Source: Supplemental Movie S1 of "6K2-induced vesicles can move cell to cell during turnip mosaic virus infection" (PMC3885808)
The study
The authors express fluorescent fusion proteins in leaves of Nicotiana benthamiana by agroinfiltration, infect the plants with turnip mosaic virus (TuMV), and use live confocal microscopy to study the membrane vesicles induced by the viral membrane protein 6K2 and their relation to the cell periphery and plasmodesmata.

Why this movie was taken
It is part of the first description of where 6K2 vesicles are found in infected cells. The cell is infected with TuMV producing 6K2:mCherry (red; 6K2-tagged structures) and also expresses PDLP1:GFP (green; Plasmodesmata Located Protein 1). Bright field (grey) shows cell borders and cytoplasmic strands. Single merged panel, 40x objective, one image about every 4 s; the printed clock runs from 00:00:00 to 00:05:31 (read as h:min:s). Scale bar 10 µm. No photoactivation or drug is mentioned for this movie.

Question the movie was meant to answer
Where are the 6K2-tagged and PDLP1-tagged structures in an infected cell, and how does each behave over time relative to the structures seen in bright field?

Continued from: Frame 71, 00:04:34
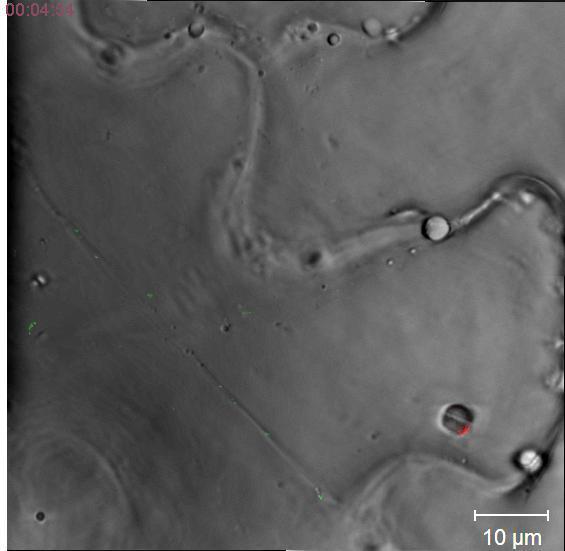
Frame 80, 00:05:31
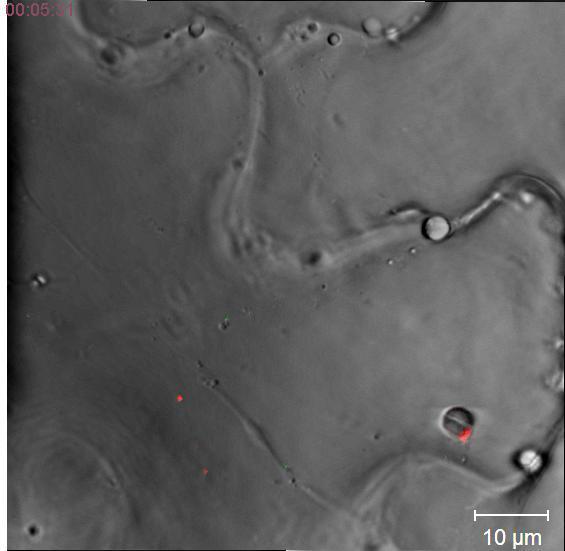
The infected cell holds a 6K2 body at the strand's wall end, then starts it inward. Beside granules and PDLP1 specks, weak 6K2 stays put for about 4 s, then becomes a bright body about 2 µm across that creeps about 1.4 and then 2 µm in successive images (0.3 to 0.5 µm/s). Granules and PDLP1 stay within about 2 µm of it. It is dimmer at the second step and gone 4 s later, by rapid departure or loss of focus. The strand then thickens and bends with granules in it, as if a bolus of cytoplasm is passing. A PDLP1 speck probably advances inward at about 1.2 µm/s. Earlier, bright PDLP1 lingered at the strand's far end for about 12 s without 6K2.

Several micrometres off the strand, a small 6K2 body moves at only about 0.3 to 0.5 µm/s in its last steps, without PDLP1. A second appears near where it started, suggesting a slower parallel route. Elsewhere, 6K2 caps a 4 µm round body that barely shifts, possibly a chloroplast; TuMV vesicles associate with chloroplasts in other work (PMC3656112), though chlorophyll fluorescence could contribute.

PDLP1 is beside the stationary granule at the end, without 6K2. This stretch therefore shows mobile and held structures of both markers, and contacts between them, but no demonstrated plasmodesmal docking.

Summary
TuMV-infected epidermal cells carry 6K2 bodies, probably vesicle clusters, through a thin layer of cytoplasm and along cytoplasmic strands. Two compact bodies 2 to 3 µm across were already present at 00:00:00. 6K2 bodies moved at 0.2 to 2.3 µm/s, mixing fast runs with stalls (fast to about 00:00:33, parked around 00:01:07 to 00:01:24). From 00:01:24 bodies repeatedly ran along one strand, away from the wall, at about 2 µm/s (00:01:24 to 00:01:44, 00:03:00 to 00:03:17, 00:03:34 to 00:03:51, 00:04:33 to 00:04:45), then slowed or left the field or focus. A tiny, very weak 6K2 speck stayed in one place on and off until about 00:04:33; it was too close to background to be sure it is a 6K2 structure.

PDLP1 appeared as sparse puncta. Some moved on the same strand at about 0.8 to 2 µm/s, often more slowly than 6K2, and others were held for tens of seconds. Contacts with 6K2 ranged from brief to paired stalls and probable shared runs. Some granules stood still while others moved, and a fast 6K2 body overtook a nearly stationary PDLP1 spot, so uniform streaming cannot explain everything. Myosin pulling on actin is probable but was not tested here. In other work, inert particles in this tissue move as organelles do, partly with local flows (PMC4591342), so runs and stalls alone do not prove a motor on 6K2.

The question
Partly answered. Most bright 6K2 bodies are mobile in the cytoplasm, and the strand is clearly a route. Smaller ones can be parked or slow (00:02:22 to 00:02:35, 00:05:15 to 00:05:31). PDLP1 has mobile strand-associated spots (00:02:35 to 00:02:39) and held spots (00:02:06 to 00:02:35, 00:03:34 to 00:04:37). The markers can stay about 1 µm apart for tens of seconds (00:00:46 to 00:01:24), and PDLP1 lay beside a small 6K2 body at both ends of a 37 µm run (00:03:34 to 00:03:51). They abut rather than merge, and several large, fast 6K2 bodies carried no lasting PDLP1. The movie does not show 6K2 docking at plasmodesmata: focused walls carry little PDLP1, no held PDLP1 spot is proven plasmodesmal, and one focal plane cannot follow structures leaving it.

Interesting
1. 6K2 signal builds unevenly on one edge of a nearly stationary 4 µm round body: absent until 00:01:24, weak from 00:01:28, stronger near 00:03:30, weak again at 00:04:08 and brightest at 00:05:31. Virus-induced membranes may be accumulating on a chloroplast. The body also turns by nearly 20° and comes into sharper focus as signal first appears, so turning, focus or chlorophyll could contribute. Sure of the rise, unsure of its cause. Test with a chloroplast-envelope marker, spectral separation, z-stacks and uninfected controls.

2. Clear 6K2 runs on the main strand all lead away from the wall. Its actin may be polarised, with delivery to the wall using other routes. Moderately sure of the bias, from one strand. Test with longer 3D tracking, an actin marker and myosin inhibition.

3. Much PDLP1 is mobile. In other work, PDLP1:GFP bodies move at about 2 µm/s along tracks much like those of Golgi stacks, dependent on actomyosin (PMC3203191), so these are probably secretory carriers. Its partnership seems selective: small 6K2 bodies ran or parked with PDLP1 about 1 µm away, while most large fast ones did not. Confident of mobility, less of identity or attachment. Test with Golgi markers, callose staining of plasmodesmata, faster imaging of both channels at once and lower expression.

